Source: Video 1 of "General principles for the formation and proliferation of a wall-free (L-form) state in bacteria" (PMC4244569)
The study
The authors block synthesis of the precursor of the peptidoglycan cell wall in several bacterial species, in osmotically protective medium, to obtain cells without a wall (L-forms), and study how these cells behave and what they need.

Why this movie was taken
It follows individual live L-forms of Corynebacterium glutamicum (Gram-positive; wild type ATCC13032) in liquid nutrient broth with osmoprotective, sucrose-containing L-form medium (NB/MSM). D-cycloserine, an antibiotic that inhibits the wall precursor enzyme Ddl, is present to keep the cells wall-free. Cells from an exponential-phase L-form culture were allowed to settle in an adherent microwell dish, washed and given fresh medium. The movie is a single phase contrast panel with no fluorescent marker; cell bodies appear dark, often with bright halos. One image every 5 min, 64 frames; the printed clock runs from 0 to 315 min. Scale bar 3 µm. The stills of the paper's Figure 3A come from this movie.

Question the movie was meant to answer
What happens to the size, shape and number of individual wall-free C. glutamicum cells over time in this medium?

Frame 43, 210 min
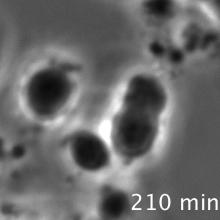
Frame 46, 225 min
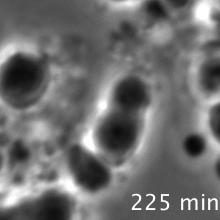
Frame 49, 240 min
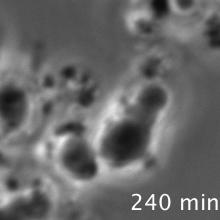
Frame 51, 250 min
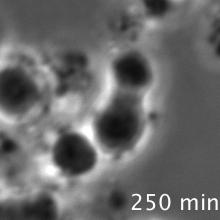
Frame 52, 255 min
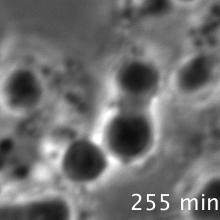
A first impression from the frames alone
A submicron-looking neck survives for about an hour, as if something stabilises or blocks it. Seen: the junction is pale and thin by 250 min, yet grey material still spans it in many frames until 310 min and is gone at 315 min. The first neck took about 20-25 min. Established: L-form division in B. subtilis does not need FtsZ and is linked to excess membrane. Inference: a purely fluid, slack neck would be expected to break or reopen, so a long-lived one suggests an obstacle or brace. Candidates are DNA trapped in the neck, residual division proteins, wall, arabinogalactan or mycolate remnants, or too little new membrane. Alternative: scission occurred near 290 min and a new protrusion made contact by 310 min.

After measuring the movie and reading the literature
A slow neck pinch in wall-free bacteria
In one division of one wall-free Corynebacterium cell, a wide bridge narrowed over more than an hour and left a faint thin strand for roughly the last 20 minutes; nothing in the images shows what, if anything, held it open.

What is missing comes first. The claim that something stabilises or blocks the neck needs a test of cytoplasmic continuity and labels for DNA, division proteins and envelope. None can be run on a phase contrast movie, and the case is one division of one cell. The cause is therefore undecided.

Wall-free Corynebacterium glutamicum divides by changing shape and pinching. Here one cell sheds a small daughter by 200 min, and the larger half divides again. The second junction is slower. It was not thin for an hour: its narrowest width was about 1.8-1.9 µm from 245 to 260 min, 1.3 µm at 285, and below 1 µm only in the five frames from 290 to 310 min, where the method no longer resolves it. The first neck went from 1.84 to 1.35 µm in 20 min. From a similar width to loss, the first took 25 min; the second took 30 or 55 min, depending on when it broke.

When it broke turned out to be harder than I first judged. Separate neighbours gave a median bottleneck brightness of 1.86. The five frames from 290 to 310 min gave 1.32-1.67, and only 1 of 18 controls was darker than their median; at 315 min the value jumped to 2.45. Gap size does not explain this. Enlarged, a strand is plain at 305 and 310 min, mixed with debris at 290-300, and gone at 315. This supports the first reader's sighting and the paper's choice of 315 min. Yet 290 and 300 min fall among separate pairs, the upper lobe changes shape at 290, and a new protrusion could make the strand. I give a continuous strand 0.6.

Ordinary variable pinching remains the simplest account. One E. coli L-form lacking murA has a slow pale bridge lasting about 35-45 min, while one neck in Video 2 lasts about 15 min. Growth of C. glutamicum L-forms on cephalexin is against a need for the division machinery but does not exclude remnants. Against my reading, the width is flat from 245 to 260 min, and closure reverses slightly between 280 and 285 min.

The source paper's Figure 3A prints this event at 220, 265, 285 and 315 min; Figures 1, 5 and Figure 4 supplement 2 do not show it. Bias of L-form division away from DNA, failed scission with stiff membranes, and tethered dumbbells are in print. Only the widths and the unprinted 290-310 min frames are left as new, and they do not identify a brace.

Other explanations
1. DNA trapped in the neck: about 0.1. For: L-form division in B. subtilis is biased away from the nucleoid (PMC7434903). Phase contrast does not report DNA; untested.
2. Wall, arabinogalactan, mycolate or division-protein brace: about 0.05. For: flat width 245-260 min, late strand. Against: narrowing resumes; C. glutamicum L-forms grow on cephalexin, which stops walled growth (Figure 4 supplement 2), though that does not show residual proteins absent from this neck. Envelope remnants untested.
3. Too little new or too stiff membrane: about 0.05 as a separate cause. The cell still divides. The cerulenin test of the paper (Figure 5E, Video 6) gives large round cells, not long necks, in the frames I viewed; neck duration was not measured there.
4. Broken by 290 min, then re-contact or debris (a timing rival, not exclusive of 1-3): about 0.4. For: 290 (1.53) and 300 (1.67) lie among separate pairs; debris drifts in the gap; tapered tip at 310. Against: 295, 305 and 310 are darker than 17 of 18 separate-pair controls at similar gaps.
5. Optical artefact: about 0.05. Rejected for 245-275 min (side contrast 112-136 grey levels); possible for 290-300.

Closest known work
Nearest: PMC4244569 (source, opened): the same event, same times, in Figure 3A; left over are the widths and the state at 290-310 min.
PMC7434903 (passages opened): B. subtilis L-forms in channels; only 4 of 45 divisions went through a chromosome. Same idea as DNA obstructing division; DNA is labelled there, not here.
PMC5390494 and PMC3603455 (reviews, passages opened): stiffer-membrane B. subtilis L-forms fail final scission, citing Mercier et al. 2012 (not opened). Here division completes.
PMC10963365 (passages opened): wall-less Gram-positive cells become dumbbells joined by a membrane tether before fission. Closest shape; other organism and medium.

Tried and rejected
My first reading, that 290-310 min looks like separate cells, was withdrawn: it compared ranges only, and with 18 controls and jitter those frames are darker than separate pairs as a group. The row-by-row count below grey 130 was set aside because it also calls 280 min open although 285 is joined. Watershed areas before 225 min fail (upper area 0.75 µm² at 210). A brightness path in Video 3 detours around the gap at 170 min, so its timing rests on the frames. Neck lifetimes in Videos 2 and 5 could not be tracked systematically. The cerulenin pair in Video 6 was not counted.

